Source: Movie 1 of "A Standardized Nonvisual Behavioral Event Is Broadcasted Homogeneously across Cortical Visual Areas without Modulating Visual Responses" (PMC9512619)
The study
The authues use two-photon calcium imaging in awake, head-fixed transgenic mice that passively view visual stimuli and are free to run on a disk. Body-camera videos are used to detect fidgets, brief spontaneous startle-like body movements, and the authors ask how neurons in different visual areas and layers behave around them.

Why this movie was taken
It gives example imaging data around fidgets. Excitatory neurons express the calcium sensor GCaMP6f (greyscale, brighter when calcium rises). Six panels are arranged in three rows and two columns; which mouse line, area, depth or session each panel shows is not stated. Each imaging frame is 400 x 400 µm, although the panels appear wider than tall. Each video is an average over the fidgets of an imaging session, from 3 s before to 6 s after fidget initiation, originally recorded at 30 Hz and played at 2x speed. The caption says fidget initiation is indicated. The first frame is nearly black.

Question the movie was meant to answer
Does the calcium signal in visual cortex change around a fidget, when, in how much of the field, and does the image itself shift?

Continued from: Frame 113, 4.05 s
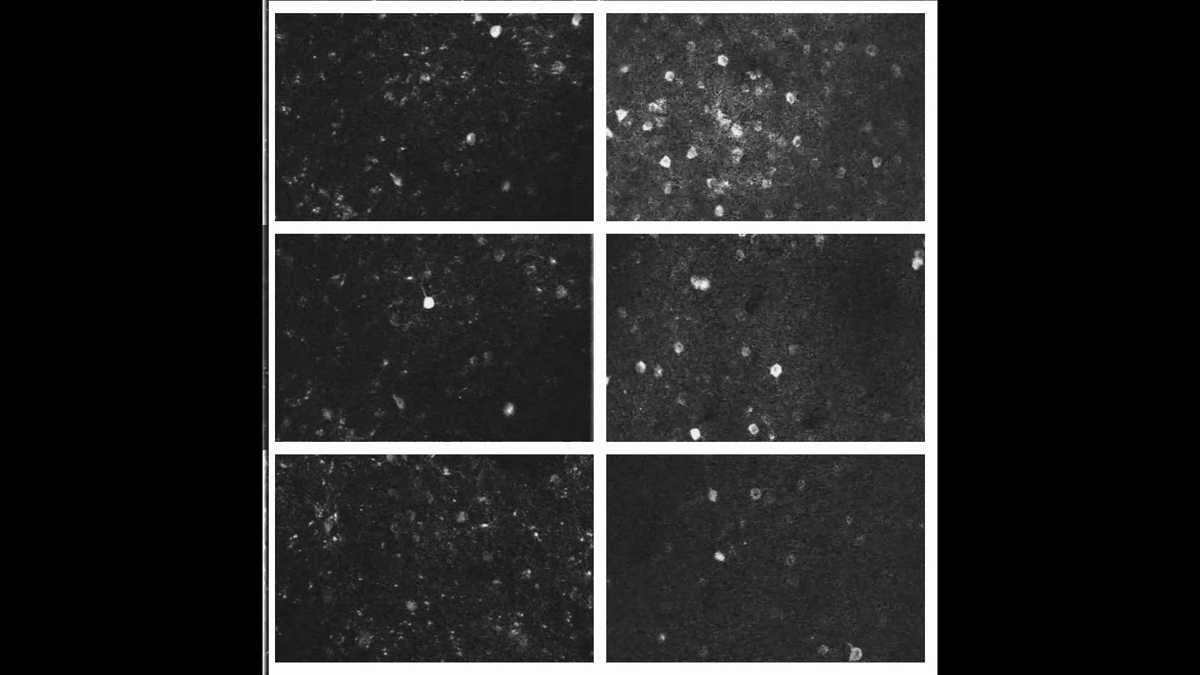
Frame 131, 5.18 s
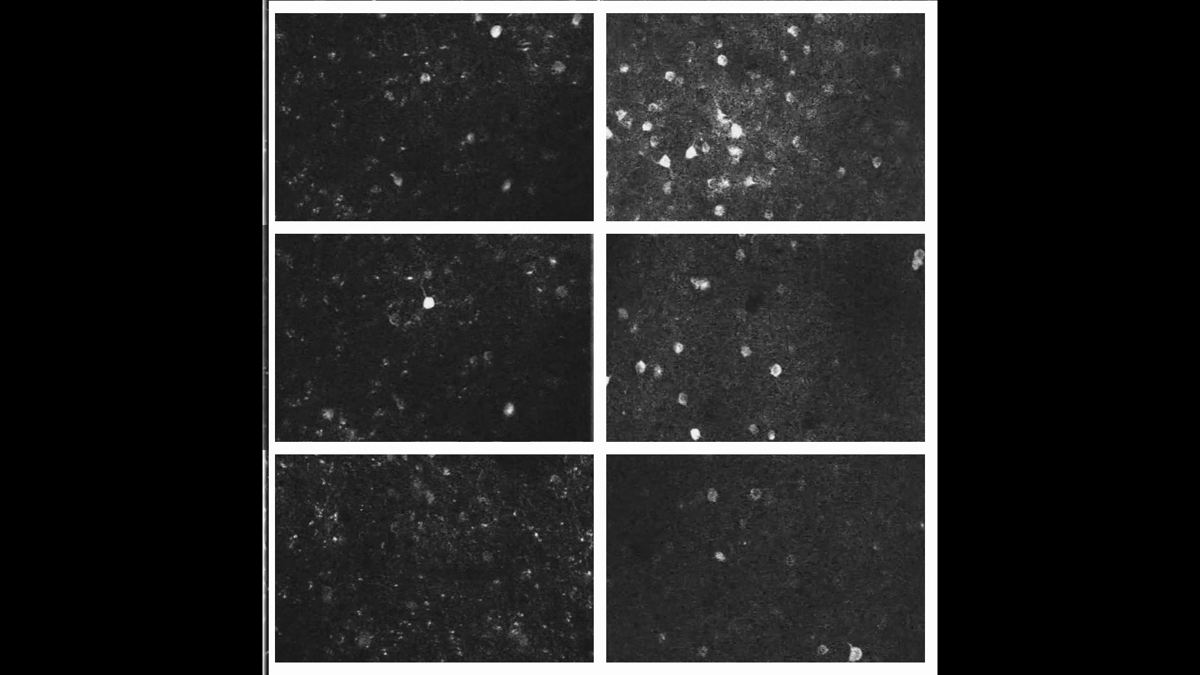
Four to five seconds after fidget initiation the tissue is still more active than before, but the fields drift apart: the upper left and middle right decline, the lower left and middle left hold, and the upper right reaches its highest level.

In the upper right, a group of pyramidal neurons that had been active for seconds intensifies. The central cell, already bright, reaches the display limit, while one below and to its left and another just below it brighten by about 4.6-4.8 s. A further cell near the upper edge joins by 5.18 s. Their pointed somata show the pyramidal shape, and the long signal suggests repeated spiking. Shared input or mutual excitation could explain the clustering, but so could common visual drive or a few large trials.

In the middle right, a central cell that had responded strongly at about 1.5 s flares again at 4.6-4.8 s and dims by 5.18 s, fitting a short burst and GCaMP6f decay. In the lower right, the two brightest cells drop by about 4.3-4.6 s and partly recover, while a cell at the bottom edge rises. The lower left's brightest early cell keeps fading as the rest of that field stays raised.

Five seconds out, the link to the fidget itself is looser, although no comparable level was seen before it. The vessel-like gap stays put.

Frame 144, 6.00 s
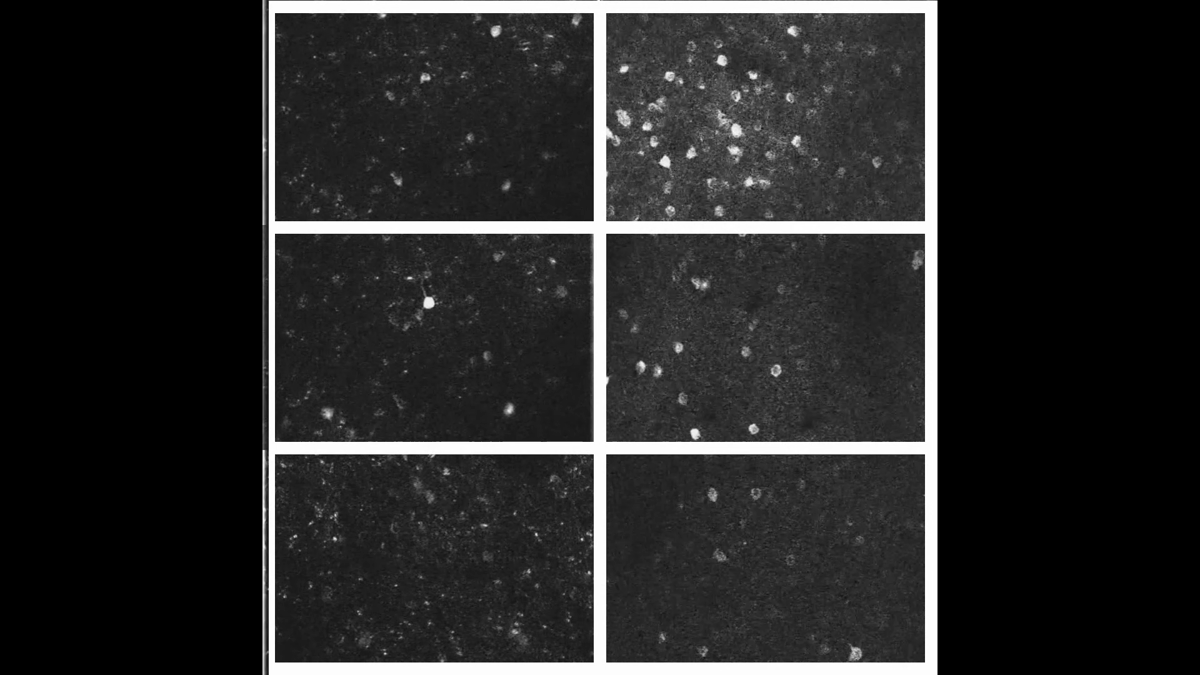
Five to six seconds after fidget initiation, five fields are still above their pre-fidget level, each recovering on its own course. The upper left and middle right are declining, yet over 40% of their area remains raised. Most of the lower left and upper right, and about half of the middle left, are still up. The lower right, which never showed a general rise, is close to its baseline.

Individual cells keep changing. In the upper right, one of the pointed cells in the active group fades by 6.00 s while its brightest neighbours persist. Cells to the right and near the lower edge strengthen, and a ring above the group becomes clear by 6.00 s. In the middle right, one lower-edge neuron brightens from about 5.5 s as its neighbour fades, probably reflecting separate starts and stops of firing. The lower right's central cell declines to a faint ring, and the middle left neuron still looks saturated.

In other work, cholinergic and noradrenergic axons in cortex returned to baseline within 1-2 s of the mouse becoming still (PMC10238096). Activity lasting beyond 5 s therefore probably needs continued movement, running or visual drive, or slow state changes within the circuit. Cells hold their positions, arguing against a sideways shift.

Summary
Pyramidal neurons in awake visual cortex fire in response to visual input and to internal state, and GCaMP6f reports that firing as a delayed, smoothed calcium signal. Before the fidget (-2.87 to -0.61 s), a few cells rose and fell on separate schedules above flat neuropil. Within about 0.3 s of initiation, five of the six fields began a shared rise. It was steepest around 1 s and approached a plateau by about 2 s, when most of the area in the upper left, upper right, middle right and lower left, and about 40% in the middle left, was brighter than before. Almost nothing dimmed below baseline. Neuropil rose weakly but clearly in the same fields. The lower right showed only a few active cells.

The rise outlasted the fidget. To 6.00 s the upper left and middle right declined partly, while the lower left, middle left and upper right stayed high. Within this plateau, single neurons started, stopped and re-fired at different times. Arousal or motor-related input probably starts the response; running, continued movement or visual drive may prolong it.

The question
Yes for calcium. Activity rises after fidget initiation in five of six fields, with a median cell half-rise near 1.1-1.3 s. At 0.75-1.2 s about 60% of the area had brightened in four of them and 31% in the middle left, against 2-9% between two halves of the baseline. A few cells lead initiation, but there is no widespread anticipation. The lower right, passing through the same averaging and display, shows about 7%, so the rise is not produced by the movie itself.

The image does not shift sideways by more than about 0.6 µm, far less than a cell body, and the shortage of dimming cells argues against a change in focus. Motion correction or averaging could still hide brief jitter. Causation is not shown: stimulus, running and pupil are not displayed, the number of fidgets averaged is unknown, and some neuropil signal may be light from out-of-focus cells.

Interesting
1. The same tissue responds differently on different occasions. The upper two left fields match closely in cell positions, yet about nine in ten matched spots rise more in the upper one, roughly threefold at the median. Its response then declines, whereas the middle left's keeps rising. The shared tissue is nearly certain; state, stimulus or display scaling could explain the difference. Compare single trials matched for running, pupil size and stimulus.

2. A brief movement is followed by seconds of raised activity. Cholinergic and noradrenergic axons lag facial movement by 100-200 ms and return to baseline within 1-2 s of stillness (PMC10238096), so they could help start this response but probably cannot alone hold it for 5 s if the mouse stops moving. Separating fidgets with and without later running, then blocking each modulator, would test this.

3. The lower right does not join in. Its layer, area, cell type or visual drive may differ, or its fidgets may be weaker; the panel labels needed to decide are absent. Imaging several depths and areas during the same fidgets would test it.

